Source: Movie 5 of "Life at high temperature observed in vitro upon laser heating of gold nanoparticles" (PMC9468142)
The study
The authors heat a microscopic area within a microscope's field of view by shining a near-infrared laser (800 nm) on a coverslip covered with gold nanoparticles, and test whether this allows living heat-loving microorganisms to be observed.

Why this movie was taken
It is part of the work on cell motility. The cells are Geobacillus stearothermophilus, a rod-shaped, flagellated bacterium with an optimal growth temperature around 60–65 °C, in LB medium in a layer about 15 µm thick between two coverslips. No fluorescent marker is used; this is a single-panel grey-scale transmitted-light view recorded with an sCMOS camera. The laser illumination is a uniform disc, which gives a temperature gradient rather than a flat profile. The labels OFF and ON appear to give the laser state, and the red overlay seen with ON presumably marks the illuminated area (the paper does not explain it). Scale bar 20 µm. Frame interval and duration are not stated.

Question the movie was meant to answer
Do the bacteria move with the laser off and on, and if so, which cells, where, when and in what manner?

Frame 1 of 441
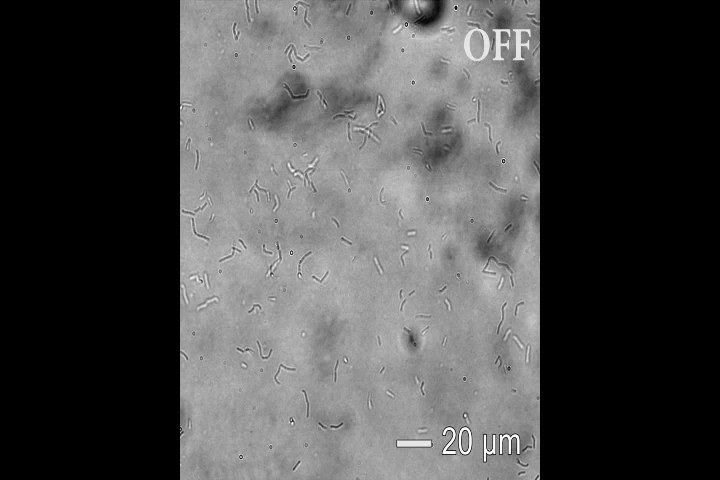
Geobacillus stearothermophilus cells are spread through a thin layer of LB as single rods several micrometres long, and as bent or branching-looking groups. The angular groups are probably daughter cells still joined end to end after division and hinged at their septa, with some neighbours overlapping or sticking together. Cells appear dark or bright mainly because they lie at different depths in the 15 µm layer, so contrast here does not report their physiological state.

In flagellated bacteria generally, ion flow across the membrane drives rotary motors that turn the helical filaments and push the cell forward. That ion gradient depends on respiration, and in a thermophile the respiratory enzymes and membrane work best near 60–65 °C. Well below that, the cells can survive yet have too little power to swim. Laser heating of the gold nanoparticles tests whether warmth alone restores motility, and because the heat falls off with distance, whether the response depends on position.

The laser is now off, so the cells are probably far below their optimum, though no temperature is shown. They are scattered without alignment or obvious gathering. One still image cannot show whether they are swimming, drifting by Brownian motion or attached to the glass; this is the baseline distribution for comparison.

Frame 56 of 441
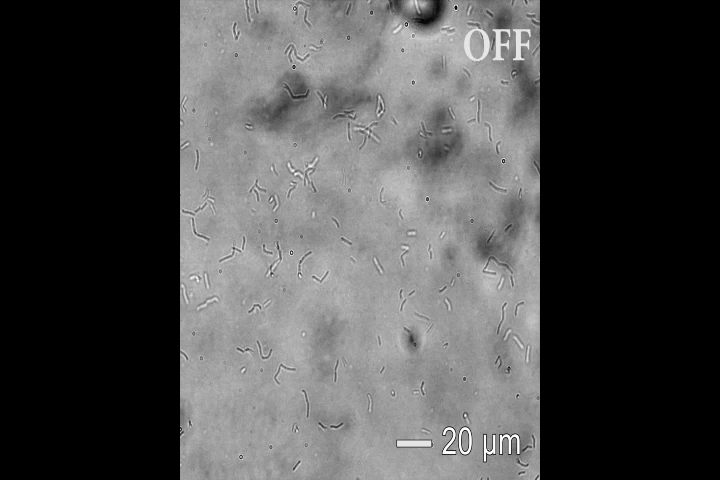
With the laser off, the population splits into cells held in place and free cells that wander without getting anywhere. Most rods and nearly all the angular groups keep the same position and shape, so they are probably stuck to one of the coverslips. Scattered single short rods turn through large angles, and some tilt partly on end, but most shift by only about a cell length. Two neighbours above the centre come close together and move apart again, their orientations changing irregularly.

This is what thermal collisions with water molecules would do to unattached, unpowered rods. Sustained swimming would carry a cell many lengths along its own axis, and no cell I can follow does that. The free cells also share no direction, which argues against flow. Weak flagellar rotation or tethering by one pole could still contribute to the turning. The baseline therefore shows that some cells are free to move but lack visible propulsion, probably because their motors have too little power in the cold.

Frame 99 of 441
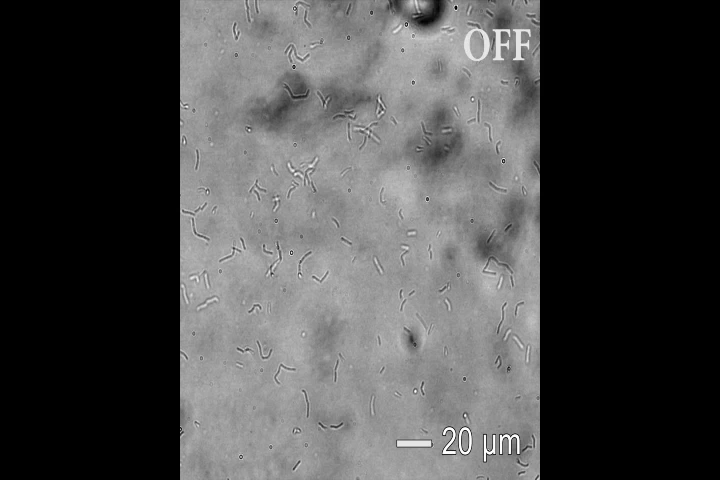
With the laser still off, the cells show no switch to swimming. The attached population has barely changed, while free rods keep turning and tilting within roughly a cell length or two of where they started. Beside the branched chain at the left edge, loose rods separate from one another while the chain stays fixed, so at least some members of that group were only neighbours, not daughters joined at a septum.

Just right of that chain, one rod swings from lying alongside a held cell to crossing it. Above them, another pivots back and forth almost in place, ending nearly end-on. Its irregular turning fits thermal motion, perhaps with one pole loosely stuck. A tethered cell driven by a strong motor would tend to spin persistently, although the unknown frame interval could hide fast rotation. This longer baseline strengthens the case that free cells lack effective propulsion, but does not show whether their motors are stopped or merely weak.

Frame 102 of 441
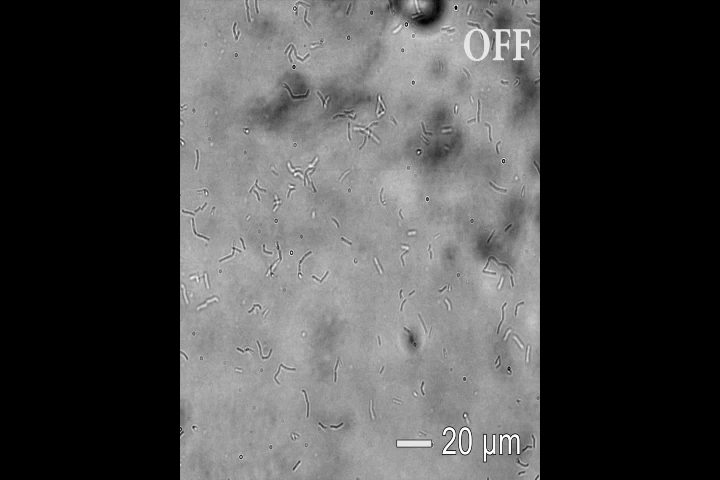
With the laser still off, the free cells keep reorienting in place and none begins to swim. Right of centre, beside a held bent pair, a short rod that was already steeply tilted tips the rest of the way until it is seen almost end-on, within two or three frames and with almost no net travel. Above it, near the top of a held chain, another short rod foreshortens in the same way, while the attached rods and angular groups stay fixed.

Turning in three dimensions without forward progress is what rotational Brownian motion does to a rod suspended in a layer deeper than the cell is long; one loosely stuck pole could allow the same tilt. The frame interval is not given, so such turns cannot be converted into a rate. What the laser-off stretch does show is the lack of travel: no free cell I can follow has moved more than about 8 µm in twelve frames, and the spread of the free cells grows no faster than diffusion. If any motors turn here, they do not propel.

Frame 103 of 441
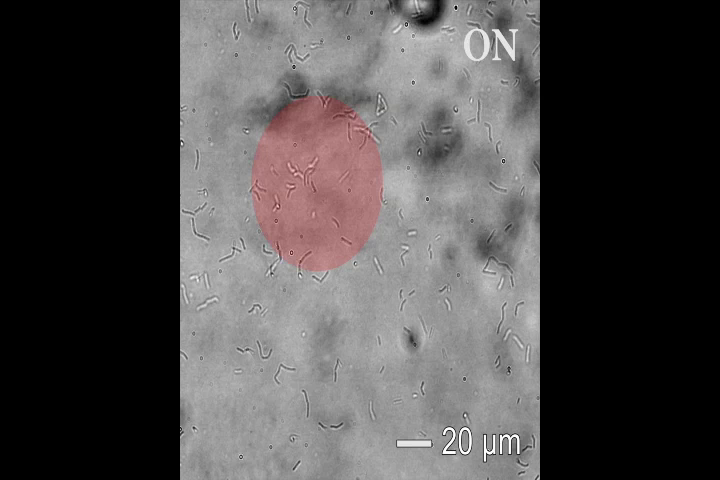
The warmth has only just been applied, and no cell has yet begun to swim. The label now reads ON and the overlay, about 75 µm wide, takes in the branching groups and a few single rods. Those groups and rods keep their places, inside and outside it. In a small cluster near the left edge of the heated area one rod has tipped to a new angle, and the triangular group just outside the upper right edge looks more open, but free cells turned this much with the laser off.

In water, heat should spread across this distance in roughly a tenth of a second, so the heated cells have probably begun to warm, with the warmth fading outward past the edge. If heat only speeds working motors, swimming could follow within seconds; if cells must first rebuild their ion gradient or make flagella, it should take longer. Nor do cells drift together, so there is no sign yet of heat-driven flow.

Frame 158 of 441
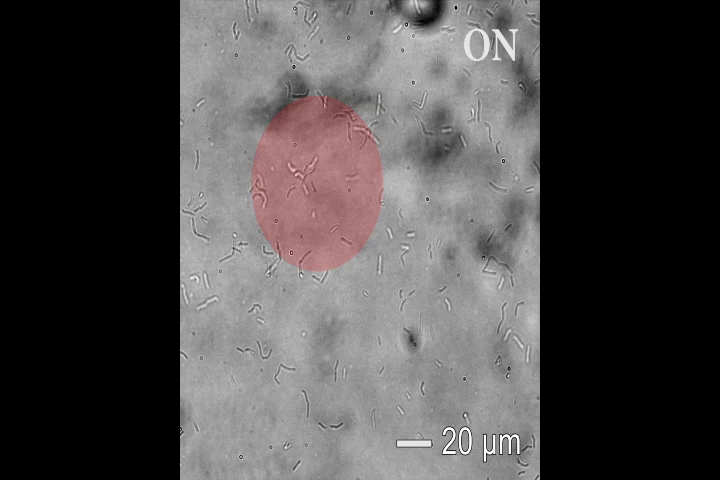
Swimming begins within a few frames of heating, and one swimmer comes from inside the disc. There, a rod from the small pair beside the central group comes away at about frame 118, crosses that group, pauses and turns on the far side, then runs out of the disc along its own long axis, close to 30 µm in the last eleven frames. Beyond the upper right edge, a rod that only tumbled beside a held bent pair before heating sets off almost at once and covers about 19 µm inward to the triangular group. That group breaks up: an angular pair moves off, and a single rod, perhaps the visitor, leaves on a smooth arc of nearly 30 µm.

Nothing like this happened with the laser off. Warmer, less viscous water would only slightly more than double diffusion, and flow or thermophoresis would not carry rods lengthwise in different directions past free cells that merely turn. Returning motor power fits best, and the quick start suggests the flagella were already built. In *Bacillus subtilis*, active swimming has been tracked up to 66 °C [PMC9069135]. A long rod below the disc, immobile before, also begins to swing. Most branching groups stay held, and a bent rod or pair slides only slowly, perhaps passively, to the left-edge cluster.

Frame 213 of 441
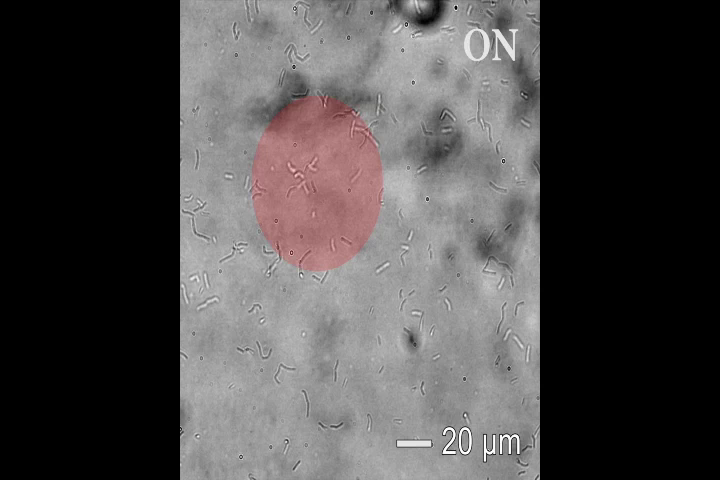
The heated cells now swim repeatedly, mostly in the warmed zone around the disc. The rod that left the disc keeps running lengthwise below its right edge for roughly 40 µm at about 2 µm per frame, passes over held groups, and stops by about frame 180 beside a thin held rod, where it only pivots. To the upper right, the rod that left the triangular group curves on beyond the held cells, while another travels about 25 µm outward and then some 15 µm back toward the disc. To the left, a free rod descends past a held cell, turns, and retraces about 23 µm in fifteen frames. These arcs and reversals are what runs broken by reorientation produce; a steady outward flow could not give them.

A bent rod or pair leaves the cluster at the disc's left edge and travels roughly 20 µm to the fixed group outside the lower left edge, so it was held by contact rather than an unseparated septum. Inside the disc, a few rods rotate and the central group partly rearranges, but free cells that leave are not visibly replaced. The held groups may have working motors too weak to break their adhesion; these frames cannot tell.

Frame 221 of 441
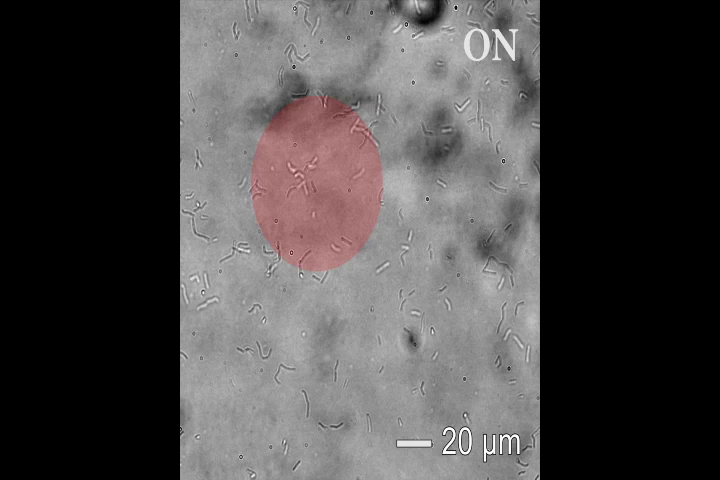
Two cells on opposite sides of the disc swim at the same time. Left of the disc, a short rod moves outward over nearly every frame along its own axis, covering about 20 µm in eight frames, and probably ends against a rod beyond, which then looks forked. Right of the disc, another short rod runs obliquely outward for about 15 µm, again nose first. Such persistence fits flagellar propulsion far better than diffusion. Both head away from the heat, so these two alone would not exclude an outward push, but another free rod right at the disc edge turns without leaving.

To the upper right, outside the disc, an angular pair rolls over until its corner points down, passing through a nearly straight edge-on view and shifting about 10 µm. Its two arms turn together, so these cells are probably still joined at their septum. Inside the disc, a few rods tilt while the branching groups stay held. Attachment may be hiding any recovered motor power there.

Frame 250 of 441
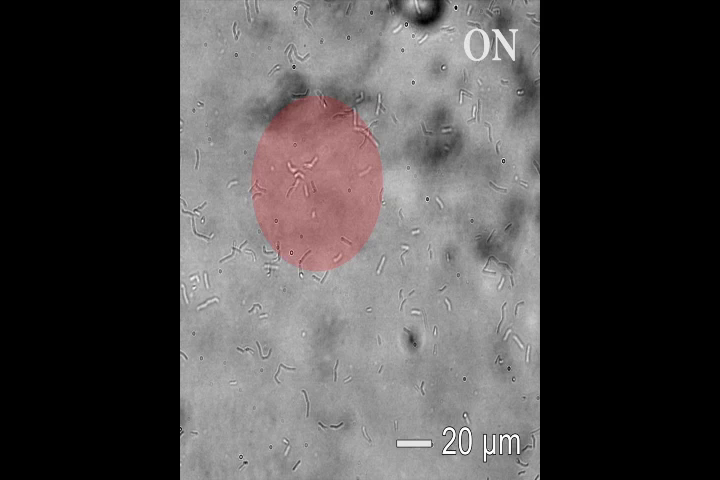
Free cells around the disc keep swimming in short runs broken by turns. Right of the disc, the short rod carries on outward for roughly 13 µm, swings round between about frames 231 and 237, then runs back about 14 µm with its body again close to its path. Turning round and going the other way is what a swimmer does when its flagella change direction or lose coordination; an outward push would not bring it back. Left of the disc, the fork has become a single rod again, so the visitor touched without sticking, and it probably continues past the held rod for another 10 µm or more. Above it, a small faint rod travels about 13 µm outward.

Just outside the disc's lower right edge, a long rod swings from oblique to upright and partly back while barely leaving its place, as a cell loosely held near one point would.

The angular pair to the upper right rolls back corner-up with its arms together, supporting a joined but free pair. Inside the disc, one rod near the lower edge turns and shifts a few micrometres, while most of the branching group stays held.

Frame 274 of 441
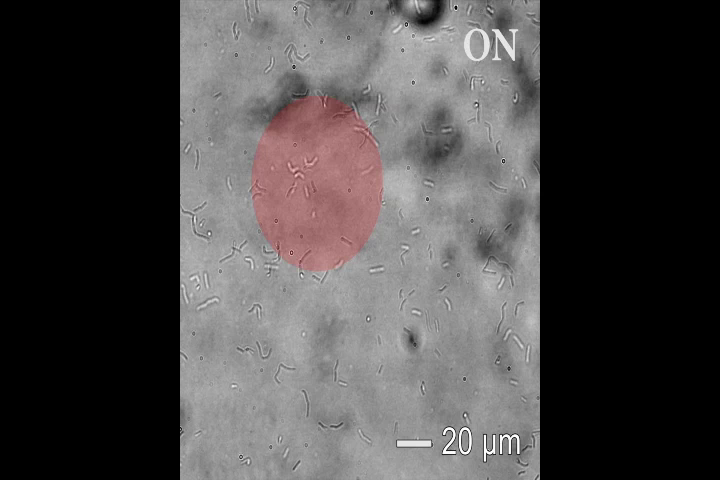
Swimming continues in fewer, shorter runs, and one cell now heads toward the heat. Left of the disc and above its middle, a small rod moves about 15 µm inward along its own axis in roughly thirteen frames, so the movement is not a simple outward push.

Just outside the disc's lower right edge, the long rod stays nearly upright, then swings through roughly 65° within about two frames, and afterwards keeps creeping round the same way with little travel. With the laser off this rod held its angle to within several degrees, so warming has either loosened it or given it a turning motor. A free rod about 9 µm long would need tens of seconds to turn that far thermally, so a flagellar kick on a partly anchored cell is plausible, though the frame interval is unknown.

Farther right, the shorter rod turns back and forth and slips about 10 µm, which diffusion could also do. The angular pair to the upper right rolls over and back, its arms together, as a joined pair should. Inside the disc, one rod slips a few micrometres to the lower edge and the branching groups stay held.

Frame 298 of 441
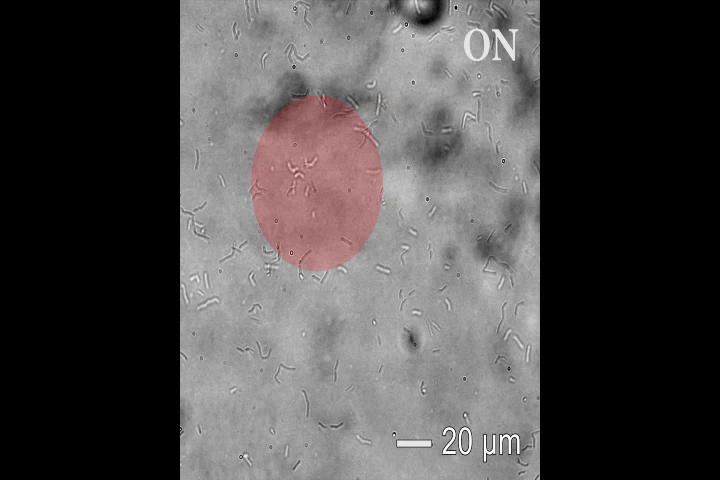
Two free cells outside the disc swim again, and the long rod just beyond the disc makes most of a full turn. To the right, the shorter rod first turns in place, then covers nearly 18 µm on a curve with its long axis following its path, as many flagellated bacteria do near glass. To the upper left, a faint rod moves about 10 µm away from the disc, turns on the spot, then runs roughly 20 µm farther out.

Outside the lower right edge, the long rod goes from level through upright, level and upright again, about 250° in one sense with its centre barely moving, and then swings back. One-way turning followed by reversal is how a tethered cell behaves when its motor switches direction; chance cannot be excluded for a single episode, but this rod was locked at one angle before heating.

The angular pair to the upper right slides roughly 15 µm, arms together, to lie against a held rod. Inside the disc, the branching groups remain attached, so warming alone has not freed them to swim.

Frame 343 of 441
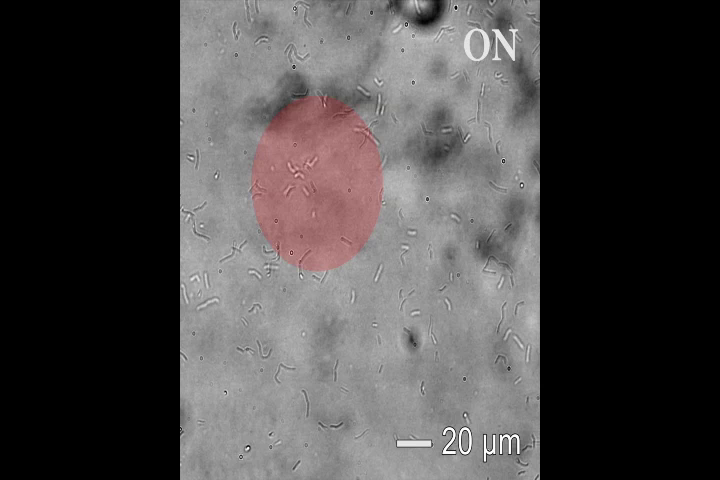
A joined pair now spins where it has settled, and a flagellar motor is the likely cause. The angular pair to the upper right leaves its held rod, arms together, comes to rest beside a held bent pair, and from about frame 309 its corner points in turn down, right, up, left and down again, twice round in the same sense in some 34 frames. Its centre shifts only a few micrometres. Random turning rarely persists through two revolutions, whereas a cell anchored by a rotating filament would do this.

To the right of the disc, the short rod swims about 17 µm outward in ten frames along its axis, then turns and comes part of the way back. A bent cell or pair at the disc's lower edge slips out by about 14 µm and a rod at the upper edge shifts outward by several micrometres, so slow outward drift may add to swimming. At the far left, a rod travels about 15 µm past the branched chain to reach a held rod, and another beside the disc tilts end-on with little travel.

Inside the disc, two members below the central group turn substantially but stay nearby, while most of the group remains held.

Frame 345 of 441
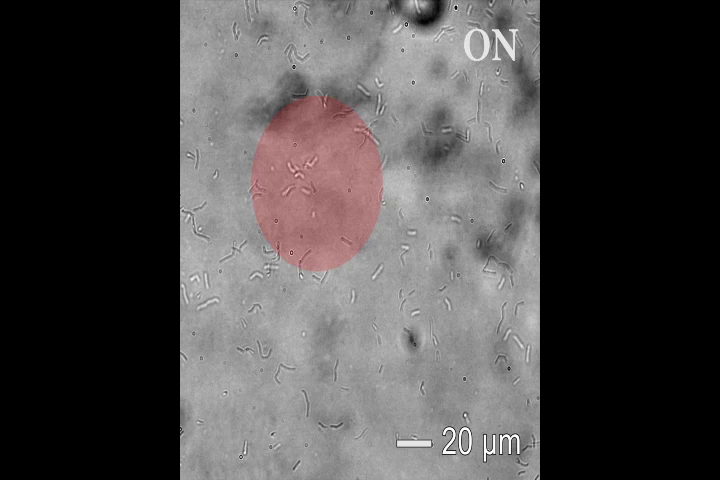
In this very short stretch of continued heating the free cells turn in three dimensions and none makes a run. Below and to the right of the disc, a short rod seen strongly foreshortened tips over to show more of its length in a single frame step. Far below the disc, another cell goes from nearly end-on to lying as a clear rod, also in one step, and both barely change place. Similar abrupt tipping occurred before the laser came on, so rotational diffusion explains these two without motor power; loose attachment by one pole could also keep a rod in place.

The angular pair to the upper right rotates by roughly 30–40° with its arms together, in the same sense as its previous two turns, so its spin simply continues. Inside the disc, one member below the central group turns while most of the group stays held. Two frame steps are too few to show whether any cell is swimming or drifting.

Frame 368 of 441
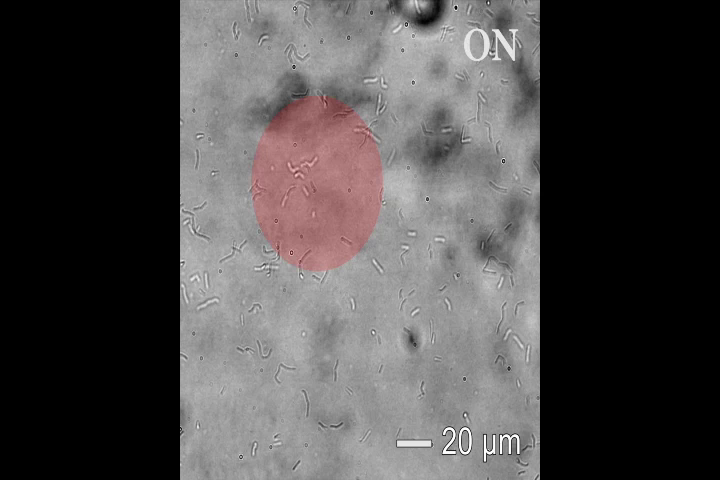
The spinning pair keeps its sense of rotation while free cells make only short moves. To the upper right, the angular pair's corner goes from down through right, up and left, then partly down again, with a slow spell while it points up. Over three-quarters of a turn with no reversal adds to the case for a tethered motor, which could slow or stall when its load or power changes.

To the right of the disc, what is probably the same short swimmer ends about 13 µm away, nearer the disc, most of it covered in about ten frames. Outside the lower left edge, a bent cell or pair turns, looks straight, then bent, then nearly end-on as it shifts about 5 µm inward to meet the held cluster there, while a rod by the right edge slips several micrometres outward. Mixed directions argue against a steady push. At the far left, the rod that had reached a held rod crosses it and wanders about 10 µm off, so that contact was not firm adhesion.

Inside the disc, the two members below the central group turn gradually to steeper angles without leaving, perhaps partly tethered. The long rod below the disc swings again with little travel.

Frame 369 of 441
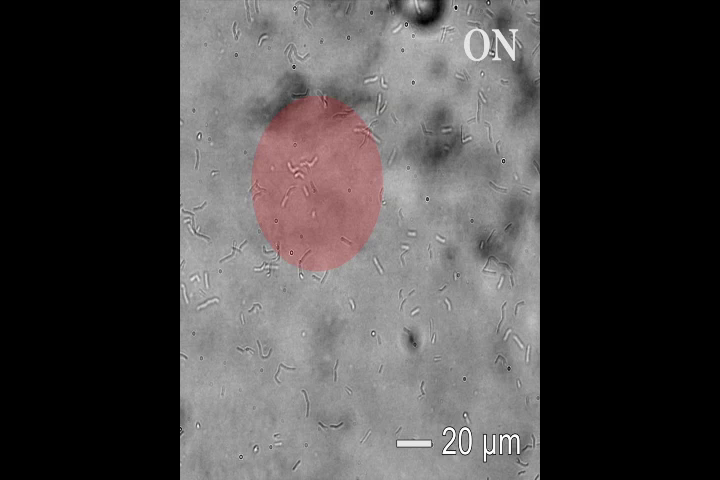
Free cells turn and tilt during this single step, and none advances by a body length. To the right of the disc, a short rod swings roughly 25° about a nearly fixed centre. At the far left, a short rod lying flat tips until it is seen almost end-on, and another near the lower left foreshortens in the same way. All three lie outside the disc, and similar turning occurred with the laser off, so rotational diffusion is enough to explain them, although a loosely stuck pole could also keep a rod in place.

One angular pair to the upper right closes its angle by about 20–25° as one arm swings toward the other. The joint may flex at an unseparated septum, the two rods may merely touch, or part of the change may be tilt. Inside the disc, the branching groups stay essentially in place. One step is too short to test for swimming, so it neither adds to nor weakens the evidence from the earlier runs.

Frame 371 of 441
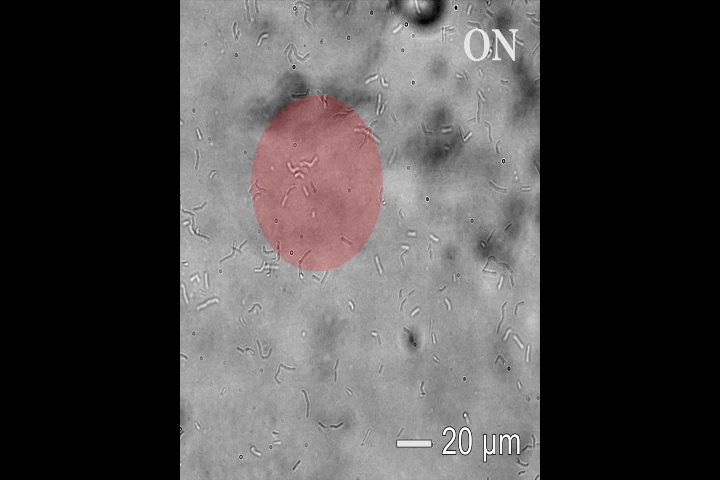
Free cells turn in three dimensions over these two steps, and only one shifts by a body length. Far left of the disc, a short rod, probably the one that had just tipped up, goes from nearly end-on to lying almost flat, its centre barely shifting. Tipping up and then back down is what rotational diffusion predicts, though a loosely stuck pole could also keep it there. Below it, a small bent cell turns to a steeper angle in place, and a nearly end-on cell well below the disc tips over to show its length.

To the right of the disc, the short rod that has swum before slips about 4 µm toward the heat, roughly one body length. That displacement alone is too short to establish propulsion, but its direction again argues against a steady outward push. The angular pair to the upper right rotates by about 20° in its usual sense, both arms turning the same way, and its corner points down once more, completing a third turn since it settled there.

Inside the disc, the branching groups stay held, so any motor activity there remains hidden.

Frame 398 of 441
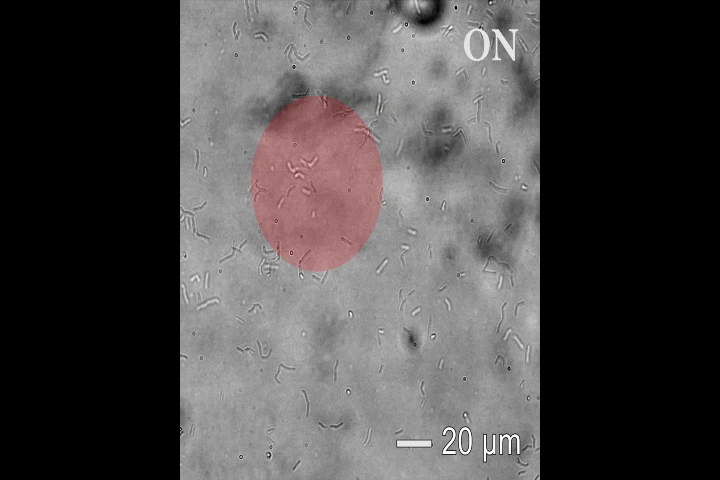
A flagellar motor is probably working here: the angular pair to the upper right, about 50 µm outside the disc, goes on spinning about a nearly fixed place. Its corner points successively down, sideways, up, round and up again, roughly one and a half turns in the same sense, with its arms keeping their order. That makes about four and a half turns without a reversal since it settled, which chance turning would hardly produce. Tethered flagellated bacteria elsewhere rotate in this way when an anchored filament is turned by its motor [PMC6079164].

In contrast, the rod at the tip of the nearby held chain swings both ways, as a passively pivoting cell would. Right of the disc, the short rod first moves about 7 µm toward the heat, then turns and runs roughly 13 µm away from it with its body along the path, before slowing. It still swims, but in shorter runs. Inside the disc, one rod below the central group turns nearly level and its neighbours separate slightly, but none swims away.

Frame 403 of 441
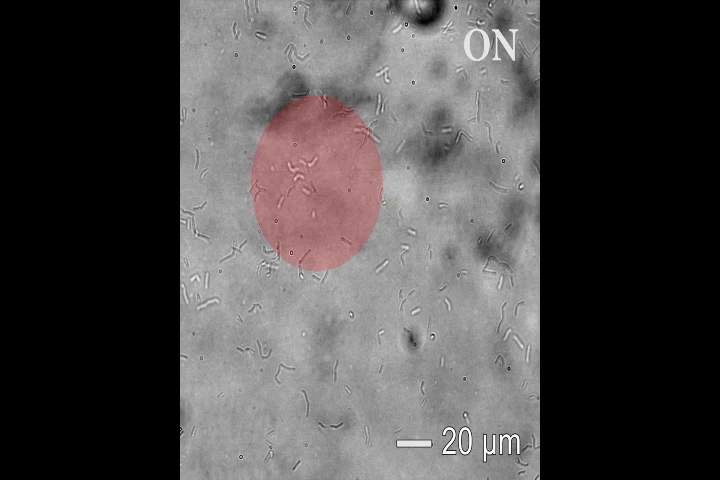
The short rod right of the disc now turns on the spot: it swings roughly 110° in one sense over about four frames, then slips back slightly, while its centre hardly moves. It has swum repeatedly and slowed just before, so this may be a pause with reorientation between runs, or a brief catch on the glass. A short free rod can also turn this far by rotational diffusion, and one partial turn cannot separate these.

The angular pair to the upper right stays corner-up and turns only about 20–30°, where its earlier average would predict nearer 100°. It slowed like this before and then went on the same way, so a pause does not undo the motor reading; flagellar motors can stall under load. The rod at the tip of the nearby chain swings from crosswise into line with it, as a loose hinge allows.

Inside the disc, the branching groups stay held and no cell swims away. No run occurs in these few frames.

